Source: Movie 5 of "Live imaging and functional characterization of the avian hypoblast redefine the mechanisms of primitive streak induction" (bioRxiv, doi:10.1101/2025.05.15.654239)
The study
The authors live-image early quail embryos cultured outside the egg to follow the hypoblast, the extra-embryonic cell layer covering the basal side of the epiblast, around the time the primitive streak forms. They ask how hypoblast and epiblast movements are related.

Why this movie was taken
At 7 h after egg-laying, a hypoblast from a transgenic H2b-GFP quail (fluorescent nuclei, shown as white dots) was placed on a host embryo. Left panel, "Without filter (sham)": the hypoblast lies directly on the epiblast. Right panel, "Filter": a porous polycarbonate filter was inserted between the two layers; it lets diffusible molecules pass but prevents mechanical contact. The magenta grid, initially square, and the yellow outline, initially a circle, are computed overlays that follow the tissue by particle image velocimetry (PIV). The printed clock runs from 7 h to 12 h over 30 frames. Scale bar 1000 µm. Anterior and posterior are not labelled in the frames.

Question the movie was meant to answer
How does the hypoblast move and change shape over time with and without the filter, and do the two conditions differ?

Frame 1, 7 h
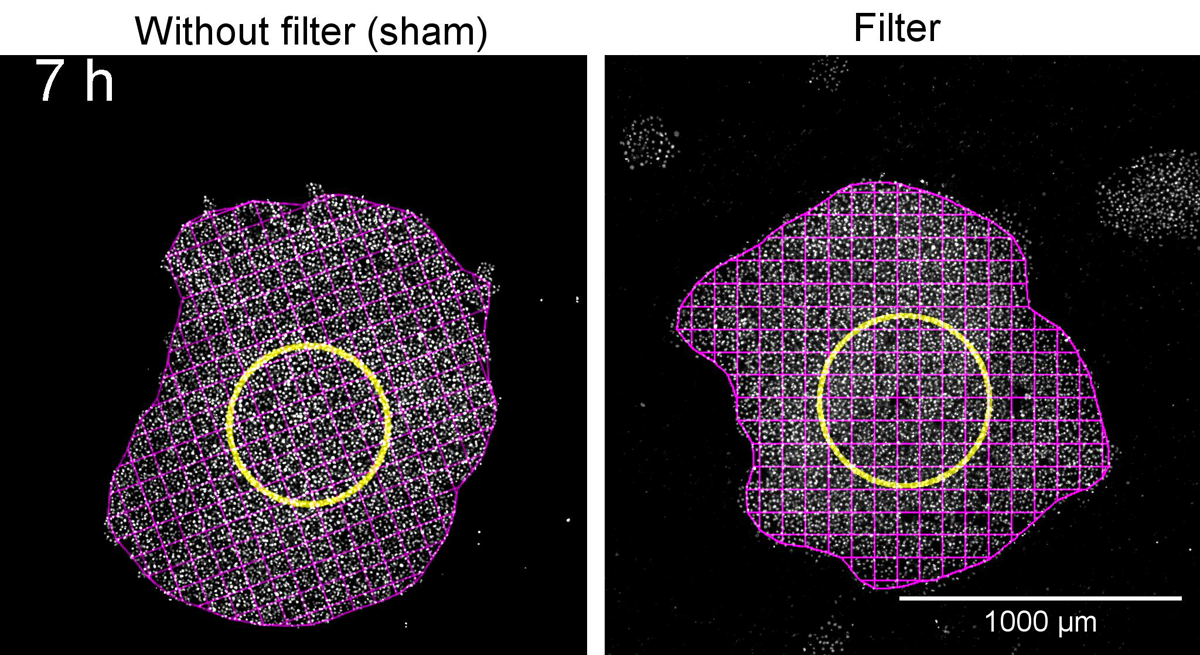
The hypoblast in both grafts is a continuous sheet at its starting point, before any tracked deformation. H2b-GFP marks every donor nucleus, and these nuclei densely and fairly evenly fill an irregular sheet roughly 1.4 to 1.5 mm across. A few small clusters protrude from the sham graft's edge, and separate islands of labelled cells lie around the filter graft, probably fragments from dissection. The host epiblast is unlabelled, so its motion must be inferred.

In the normal avian embryo, the epiblast is an epithelium that flows in two counter-rotating whorls along the midline before and during streak formation [PMC11087055]. Beneath it, the hypoblast expresses inhibitors such as Cerberus and restricts where a streak arises by antagonising Nodal [PMC1852305], and endoblast entering from the posterior displaces it [PMC7058932]. Whether its cells crawl on their own, spread as a sheet, or are carried by the epiblast through the intervening matrix is the issue here.

The filter passes diffusible signals but blocks traction between layers. If contact drives hypoblast movement, only the sham graft should follow an epiblast-like flow; if soluble cues plus autonomous motility suffice, both should. The still-square grids and round tissue patches are the reference for that test.

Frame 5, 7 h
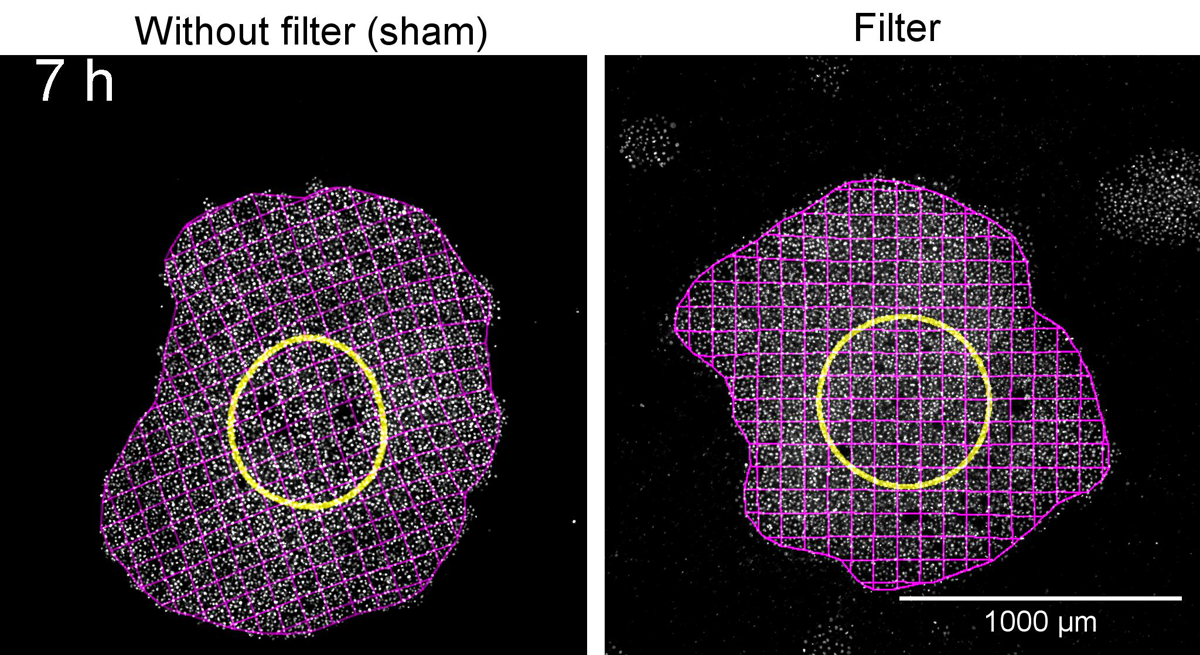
The hypoblast touching the epiblast has begun to deform, while the one behind the filter has barely changed. Over roughly 40 minutes, the tracked disc in the sham graft lengthens by about 5% along one axis and narrows by about 4% across it. Its area is therefore nearly conserved, which indicates convergence-extension-like shear more than simple spreading. The change builds gradually, and the far end of the sheet shifts outward along the same axis. The filter graft's disc stays round and its grid square, apart from slight movement at the margin.

This early difference favours mechanical coupling: the epiblast's flow probably drags the hypoblast through adhesion or shared matrix. The strain is still small, however, and the epiblast is unseen.

Late in the interval, small nucleus-free gaps open in the sham disc. The sheet may be parting where cells are pulled, though local cell rearrangement or loss could do the same. The clusters at the sham graft's edge also protrude less, as if settling into the sheet.

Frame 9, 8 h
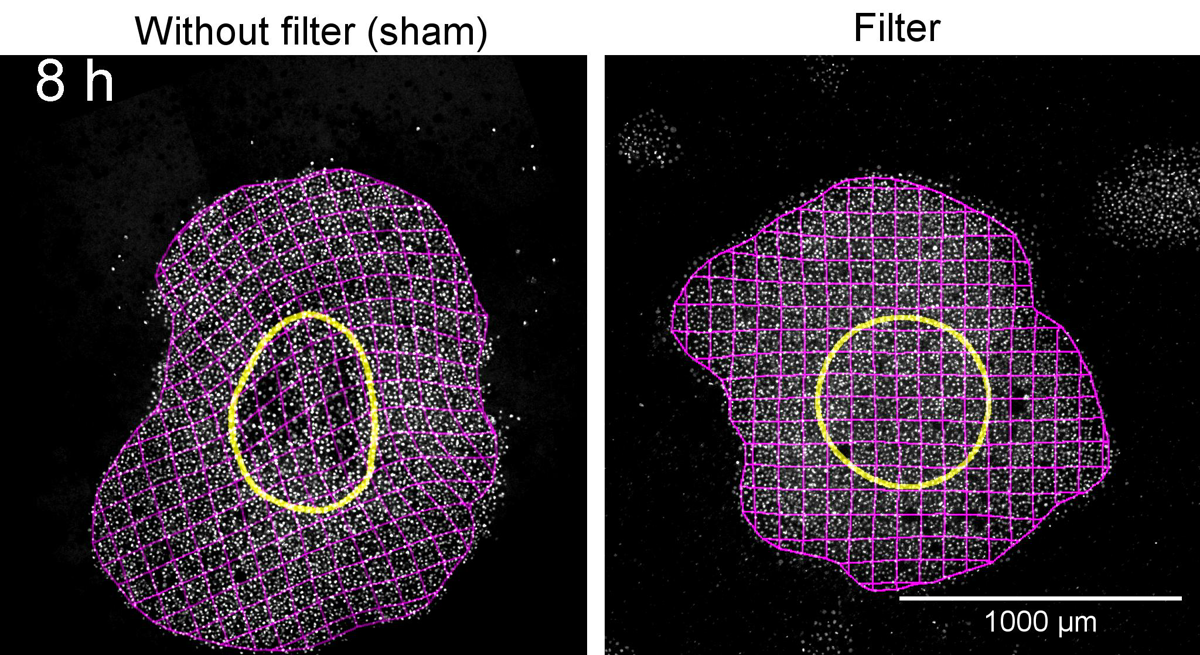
The hypoblast touching the epiblast is now stretching faster and unevenly. Over about 40 minutes its disc lengthens by roughly 16% and narrows by about 7%, becoming egg-shaped. The speed-up starts abruptly: nuclei move about twice as far in the first step as in those just before or after it. The disc's area grows by about 9%, so the shear now comes with local dilation, more than the near-conserved area noted earlier. Nucleus-poor gaps multiply and enlarge until they fill about 8% of the disc, as expected if the sheet is pulled apart faster than its cells can rearrange to fill in. Faint background outside the graft also comes into view, so a focus shift may exaggerate them.

Beside the disc and beyond its narrow end, the sheet is bent into arcs. Nuclear density on the flanks is unchanged and rises only slightly beyond the narrow end, while it falls by about a fifth inside the disc. This pattern probably reflects an underlying epiblast that converges and extends locally, though the epiblast remains unseen. More isolated labelled cells are visible around the sham graft, possibly shed from its edge or newly in focus.

Behind the filter, the disc remains round. Slight outward creep at the margin hints at spreading, but without directional strain, so diffusible signals alone are not reproducing the deformation.

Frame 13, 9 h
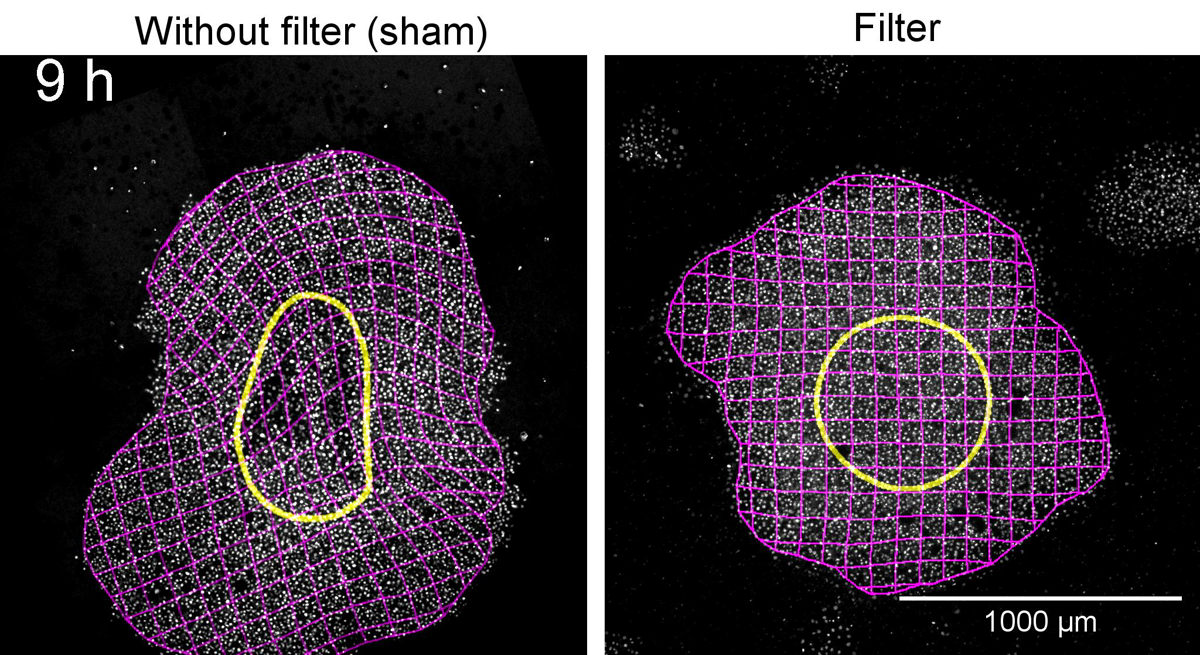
The hypoblast in contact with the epiblast keeps converging and extending, while its area still grows. Over about 40 minutes its disc lengthens by another 14% or so and narrows by about 7%, steadily rather than in a burst, and its area gains about 7%. The end that tapers advances about 65 µm and the opposite end about 30 µm, so the tissue is stretched while being carried mainly one way. The flanks bend toward the disc, leaving a waist between flaring lobes. This fits opposed tissue flows converging on a midline, probably those of the unseen epiblast.

The nucleus-poor gaps neither spread nor close: they merge and break up but still occupy about 8% of the disc. Faint nuclei show inside some of them. The gaps are therefore probably not all holes; some of their cells may lie out of focus, and tearing under tension is only one possible reading.

Behind the filter, the disc stays round to within 1–2%, while the margin creeps outward by roughly 10 µm in places. These cells can probably spread a little unaided, but without contact they do not generate the directed strain.

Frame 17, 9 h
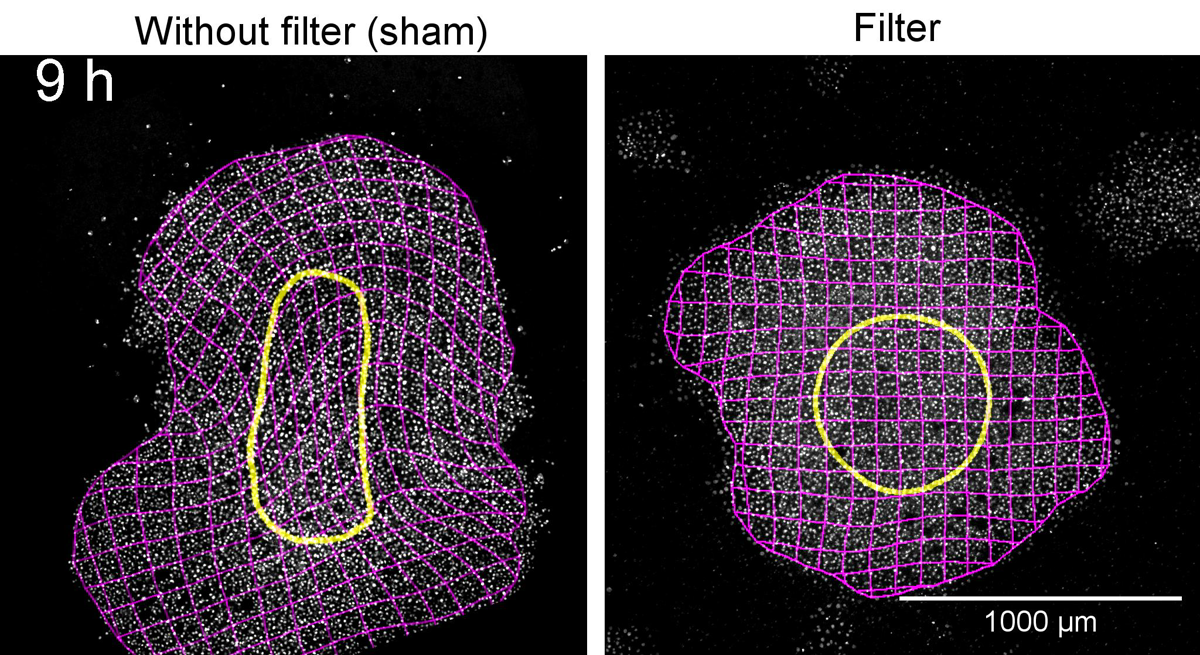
The hypoblast in contact with the epiblast is stretching at its fastest so far, and now from both ends. Over 40 to 50 minutes its disc lengthens by roughly 20% while its middle narrows by nearly as much, turning the egg shape into a slightly waisted strip. More than a third of the gain falls in one step, when nuclei across the whole sheet move about twice as far as in neighbouring steps. A time point is probably missing there, but the steps on either side show that extension has quickened. Each end advances about 80 µm, so the earlier one-way drift has become more symmetric extension. Tissue beside the strip bends and shears, and the lobes at the broader end swing outward. This probably mirrors paired vortices in the unseen epiblast, with an extending midline between them.

The nucleus-poor gaps shrink from about 8% of the disc to 1%, mostly in the first two steps, although the disc's area grows by about 11%. Convergence alone therefore cannot explain their closure. Cells may rearrange or move in, but the background outside the graft fades as the gaps fill, so cells returning to the focal plane are at least as likely.

Behind the filter, the disc lengthens by only 2–3% and its grid stays nearly square. The widening contrast strengthens the case that sustained contact is needed for this directed deformation.

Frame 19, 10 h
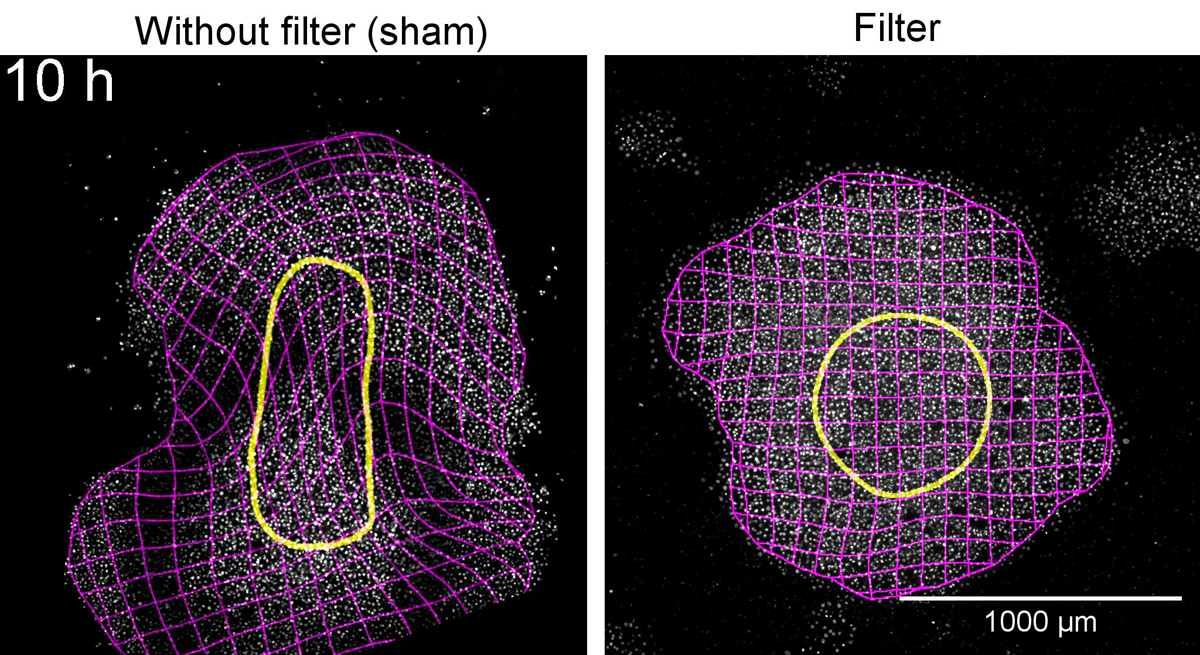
The hypoblast in contact with the epiblast keeps extending from both ends, but its convergence has nearly stalled. Over about 20 minutes its disc lengthens by roughly 7%, the tapered end advancing about 45 µm and the other about 20 µm, while its width barely changes. The tracked area therefore grows by about 10%, so the cells there may be spreading or thinning as they are pulled, although part of the disc is dim and tracking there is less certain. The lobes beside the broader end swing outward by about 20 to 30 µm and the neighbouring grid curls further, consistent with paired rotation in the unseen epiblast.

Nuclei fade across one flank and part of the disc, then brighten inside the disc as the other flank dims. This patchwork shifts too fast for cell loss or migration; the sheet has probably bent or drifted out of focus. It also weakens my reading of earlier gaps as tearing and refilling.

Behind the filter, the disc lengthens by only 2–3%, so the hypoblast still shows no comparable extension without contact.

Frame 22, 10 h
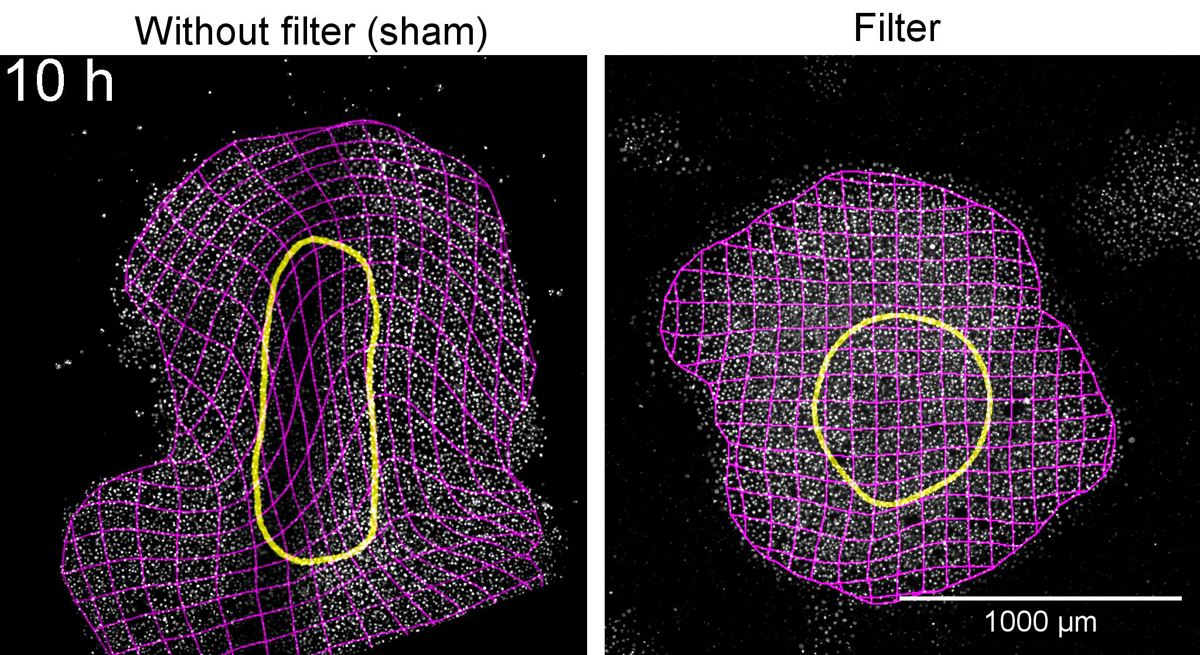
The hypoblast in contact with the epiblast keeps elongating without further convergence. Over about 30 minutes its disc lengthens by roughly 12%, with the tapered end advancing about 70 µm and the broader end about 50 µm, while the width holds nearly steady. The sheet is therefore probably still being pulled along the epiblast's extending axis, with its cells spreading or thinning to cover more area.

Nuclei on the dimmed flank reappear within about 10 minutes, which supports a shift out of focus rather than cell loss. A dim band then spreads along the strip's long axis, starting on one side, and only faint nuclei remain there. The sheet may be bending along its midline or lifted by changes in the unseen epiblast; true thinning is also possible. Tracking inside this band is less certain, so the area gain is tentative.

Behind the filter, the disc lengthens by about 5% at nearly constant width, bulging at one end. This is its first noticeable asymmetry, probably slow spreading, and remains far from the sham's deformation.

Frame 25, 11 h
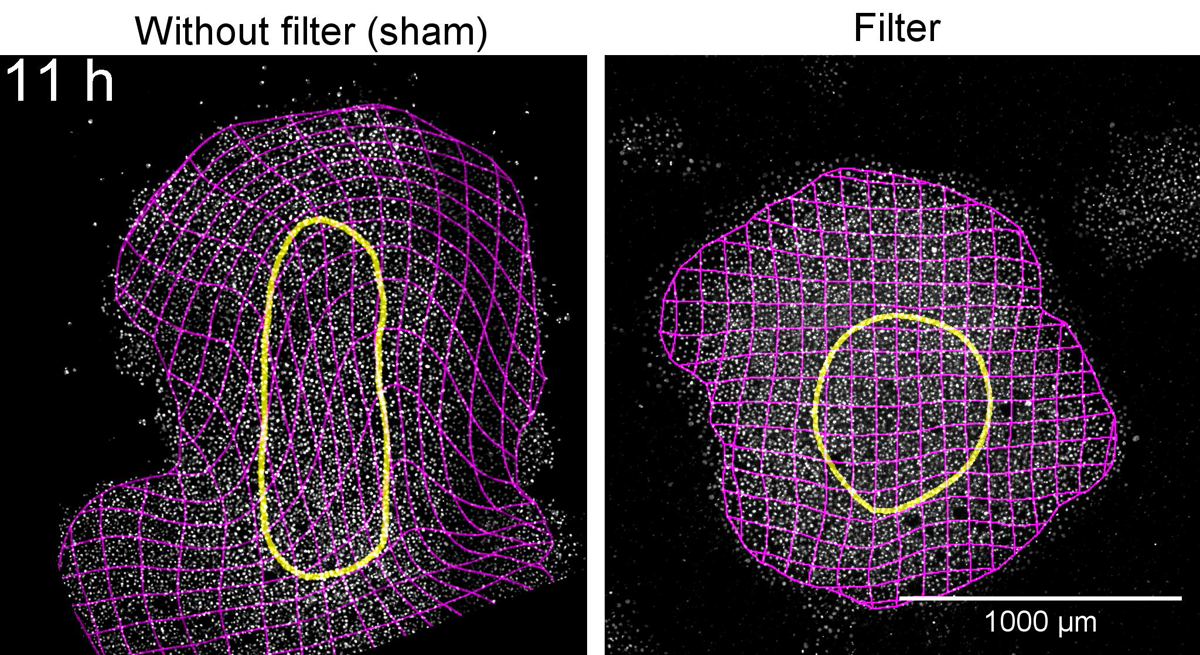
The hypoblast in contact with the epiblast keeps extending along the same axis but no longer narrows. Over about 30 minutes its disc lengthens by another 11% or so, the tapered end advancing about 70 µm and the broader end about 50 µm. Its width also grows by several percent, mostly toward one flank, so the tracked area rises by about 17%. If that is real, its cells are dilating as well as being stretched, probably because convergence beneath has waned while extension continues.

The dim band leaves the strip and sweeps across that flank, covering 100 µm or more between frames, far faster than the tissue moves. Nuclei reappear densely behind it, so the band was not a thinned or lasting midline fold, as I suggested earlier, but probably a passing focus or height change. Because it moves toward the widening side, it may have biased the tracked width.

Behind the filter, the disc lengthens by only about 4%, again at its bulging end, while small nucleus-poor gaps just beyond that end persist without opening up. Slow local spreading is likely.

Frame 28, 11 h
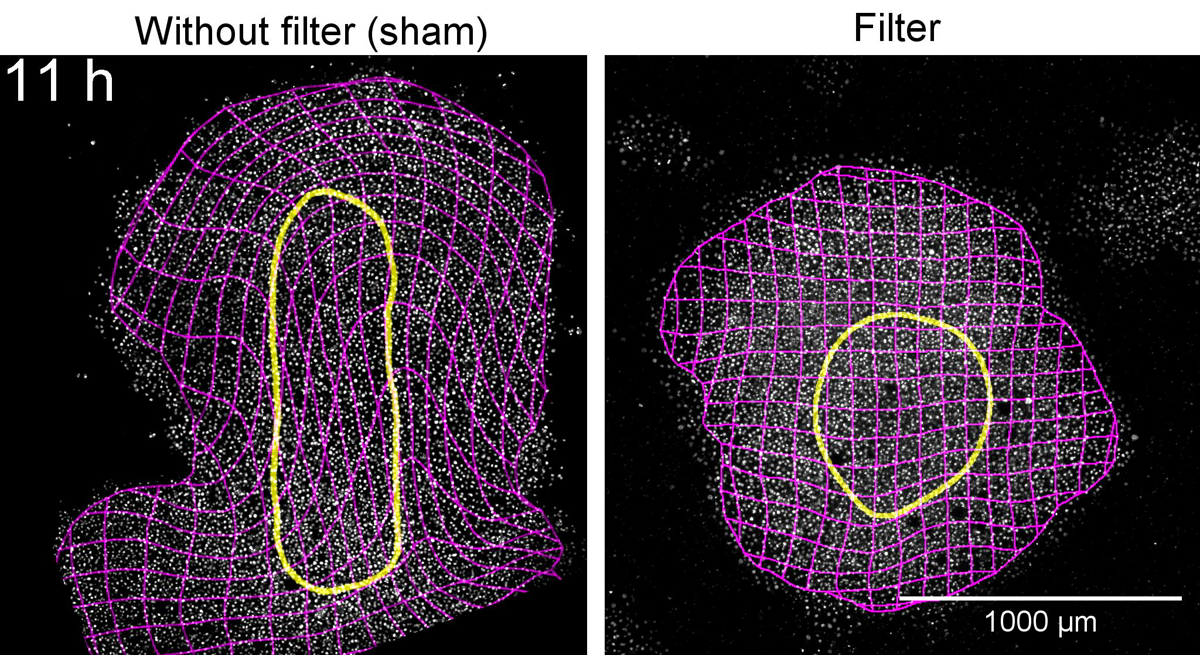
The hypoblast in contact with the epiblast is still lengthening along its established axis. Over 30 to 40 minutes its disc extends by roughly 12%, the tapered end advancing about 100 µm and the broader end about 50 µm, while its width stays almost constant. The leading margin moves outward with the tapered end. One waist bends further inward, while the strip shifts about 40 µm toward the opposite flank, so the flow is probably no longer symmetric, although slight sample drift could contribute.

Nuclei across the dim flank return within the first step, which fits recovery from a focus or height change rather than cell loss. Nearly half the elongation falls in that same step, but nuclei across the whole sheet, not only the dim flank, move about twice as far as in the next one. A time point is probably missing, so this is not a burst.

Because the disc lengthens without narrowing, its area grows by about 14%, so dilation continues. Nuclei inside stay about as dense as before, so stretching a fixed set of cells does not account for the added area. Division, nuclei coming into view or slippage of the tracked outline could each contribute.

Behind the filter, the disc lengthens by only about 3%, still at its bulging end. This is probably slow local spreading, so directed extension remains tied to contact.

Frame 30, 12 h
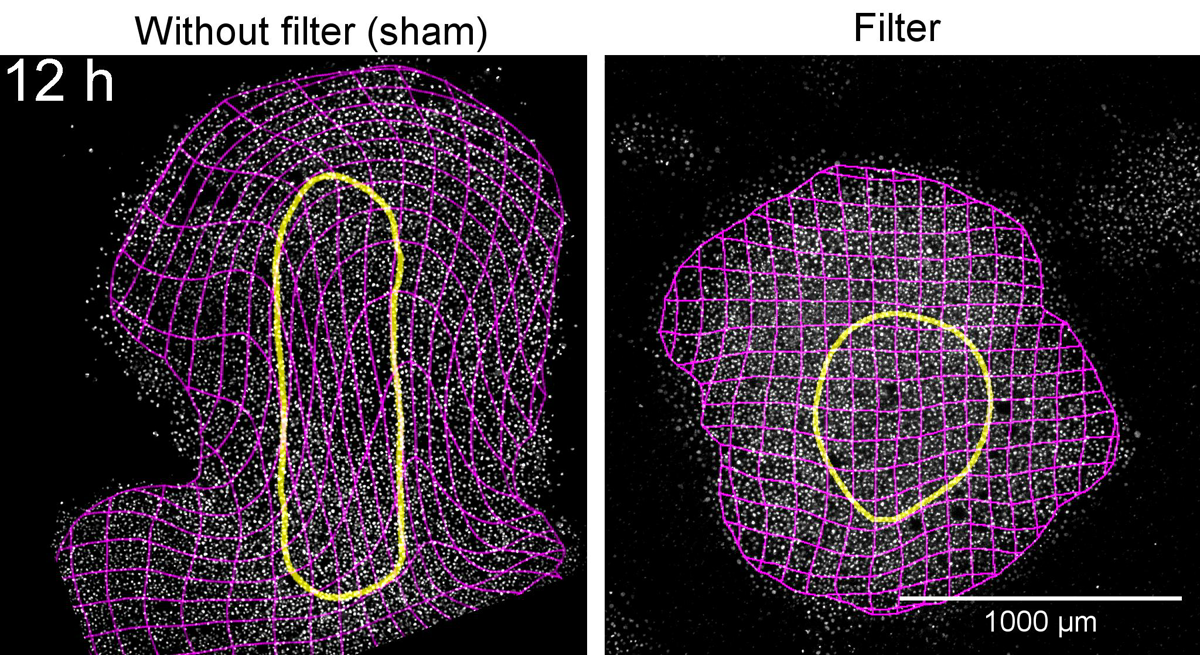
The hypoblast in contact with the epiblast is still extending along the same axis, at an undiminished pace. Over about 20 minutes its disc lengthens by roughly 6% at nearly constant width, the leading end advancing about 55 µm and the opposite end about 20 µm. The lobe beside the leading end swings outward by up to about 50 µm and the opposite waist cuts inward by as much, while the strip shifts about 20 µm, so the flow remains asymmetric. Extension without new convergence fits a sheet still pulled by the unseen epiblast, and nothing yet shows that flow ending.

The tracked tissue is now about 3.3 times as long as wide, against about 1.2 behind the filter, where it lengthened by only about 2%. Diffusible signals and the hypoblast's own motility therefore do not suffice under these conditions, which supports mechanical coupling. The filter could also offer poor traction or impede the host epiblast beneath, and these frames cannot exclude either.

